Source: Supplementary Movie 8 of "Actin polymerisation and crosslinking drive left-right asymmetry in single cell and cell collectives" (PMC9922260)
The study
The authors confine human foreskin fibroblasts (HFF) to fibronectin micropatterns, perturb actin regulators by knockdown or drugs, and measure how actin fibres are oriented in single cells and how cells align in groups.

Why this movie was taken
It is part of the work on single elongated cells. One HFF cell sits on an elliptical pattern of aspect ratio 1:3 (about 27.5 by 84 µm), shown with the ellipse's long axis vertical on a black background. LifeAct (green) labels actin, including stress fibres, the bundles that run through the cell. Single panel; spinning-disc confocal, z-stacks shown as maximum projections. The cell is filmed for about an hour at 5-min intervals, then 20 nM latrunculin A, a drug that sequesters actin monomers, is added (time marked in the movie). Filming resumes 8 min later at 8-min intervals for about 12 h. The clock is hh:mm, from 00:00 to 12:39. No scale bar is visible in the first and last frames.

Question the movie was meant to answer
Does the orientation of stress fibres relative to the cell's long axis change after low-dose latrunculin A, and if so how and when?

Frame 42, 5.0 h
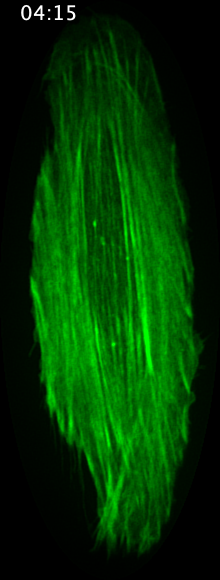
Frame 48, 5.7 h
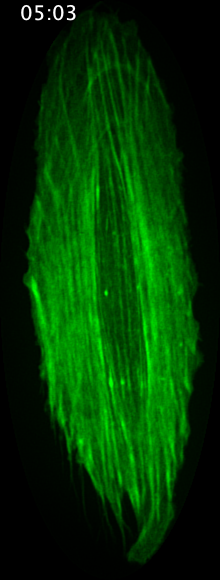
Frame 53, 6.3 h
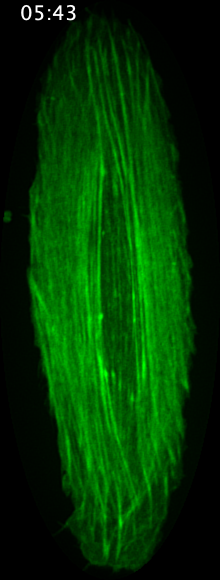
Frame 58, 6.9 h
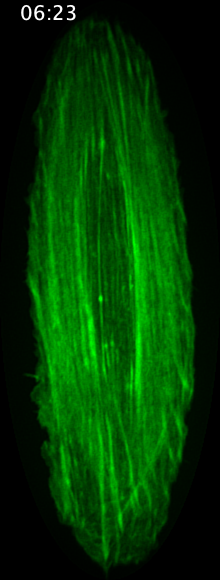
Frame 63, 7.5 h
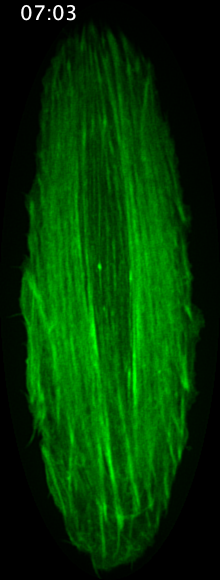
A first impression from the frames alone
Several actin puncta line up across the cell, carry tails and move in register. Seen: at about 05:03 puncta sit side by side at nearly the same level along the cell. They remain grouped, shift slightly downward, then toward the upper pole. At 06:15-06:23 they look like a comb, each with a strand trailing toward the lower pole. Puncta at the middle and top of the zone also move upward over this interval. Inference: neighbouring fibre ends are mechanically linked, perhaps at the rim of the nucleus or by lateral crosslinking. Independent recoils would not be expected to align and move together.

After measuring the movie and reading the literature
Two actin dots drift together with surrounding actin
In one fibroblast given a weak dose of an actin drug, one pair of bright actin dots on neighbouring fibres drifted down and then up together for over two hours, as did the actin around them, so shared drift explains it without a special tie, though a tie was not ruled out.

This rests on one pair of dots in one cell. No test available here can separate a mechanical tie from shared drift, so the first reader's cause stays open.

A fibroblast confined to a narrow ellipse carries most of its actin in long parallel fibres, with a dim central strip that is probably over the nucleus (inferred; no DNA label). After low-dose latrunculin A, bright actin dots are seen in that strip. The first reader saw several line up near its lower end, trail tails and move together, and inferred linked fibre ends.

What is seen: two dots on neighbouring fibres can be followed from 04:31 to 08:07 (frames 44-71). They travel about 9 µm down, reverse near 05:20, then go about 13 µm up. From frame 47 to 65 they stay level to within 0.8 µm. Step velocities correlate at 0.78 in the upward phase (n=12). At 06:15-06:40 three or four strands trail towards the lower pole, but only two heads are bright and the third sits lower. Dots at the middle and top also drift up, mostly without step-by-step agreement, and the middle dot closed on the pair from 118 to 43 pixels. This is not a rigid group.

Why together? With all tracked dots masked, the remaining actin around the pair moved with it (r=0.93), and actin just below moved similarly (r=0.83). The simplest reading is that the dots are carried by a local actin layer that drifts and stretches at about 0.13 µm/min; neighbours in such a flow stay together. After frame 63 movement stalled, correlation was 0.09 (n=6) and the offset grew. Against this, actin near the middle dot read several times slower than the dot in frames 44-49, some frames at the pair disagree, and the fibres' own tails remain in the measured window. A real lateral tie would also pass this test.

Nuclear anchoring is untested. In one Hoechst-labelled untreated cell (Movie 1) fibre ends lie over the nucleus, but central dots also occur in one enucleated drug-treated cell. By eye, dots at the central zone or inner fibre ends appear in four of five other movies (also); paired motion was not measured in any.

The paper does not mention or plot the dots in the text searched, Fig. 9 or Supplementary Fig. 13. Flowing actin with the nucleus in tow, moving foci, and latrunculin nodes are published. This is a small example of known behaviour; cutting one fibre of a pair would decide it.

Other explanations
1. Nuclear anchoring of puncta (rim or LINC lines): about 15%, untested here (no DNA channel; my dark-zone tip tracking failed). For: in Hoechst-labelled untreated Movie 1 fibre ends lie over or at the nucleus (1 cell, by eye). Against: M and the pair change spacing by about 75 px, so they cannot all be fixed to one rigid object; central dots also occur in the 1 enucleated LatA cell of Movie 6, though that does not show register.
2. Direct lateral link between the two fibres: about 15%, not excluded. For: level within 0.8 µm for 144 min at 0.8-1.9 µm lateral spacing; r=0.78. Against: offset goes -12 to +11 px over the whole track and correlation is lost after f63; n=6 there is too few to be decisive. M and a right-rim punctum at a similar level but about 30 px apart do not correlate (r=0.23, n=13; 0.40, n=6 in f51-63).
3. Independent recoil of broken fibres: <2%; the movement is slow, reversible, hours long.
4. Projection, drift or display artefact: about 2%; depth coincidence in the maximum projection cannot be excluded.
5. Focal adhesions: <2%; the objects travel about 13 µm.

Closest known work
Nearest opened: PMC6432717. Same: confined HFF, centripetal and swirling actin flow with the nucleus following and coupling kept; actin foci joined by thin bundles flowing centripetally in EGF-treated NBT-II cells; low-dose LatA in keratinocytes. Differs: circular islands, foci in another cell type, no paired register. Left as new: only the description of one level pair of fibre-end dots reversing together.
PMC5070803 (opened): cytoplasmic actin nodes under LatA, cohesive network with DAAM1; no stress-fibre comb, 500 nM in its movie.
PMC8043254 (opened): dorsal actin cables moving over the nucleus with retrograde flow, TAN lines; no puncta or LatA.
PMC4714978 (abstract only): arcs fuse laterally during centripetal flow. PMC9922260 (opened): source.

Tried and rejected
Dark-zone tip as a proxy for the nucleus: threshold failed at most of f51-60, not used. Whole-window flank flow: several windows gave low match (0.4-0.5) and jumps to the search limit; the two better-behaved regions are reported above. Rigid motion of all puncta: rejected by changing spacing. Puncta count in the central box: 0-1 before LatA (12 frames) and mostly 2-7 at f33-80, 1 cell without vehicle control; Movie 1 has bright fibre ends untreated, so LatA specificity is not claimed. No chance-alignment null was run.

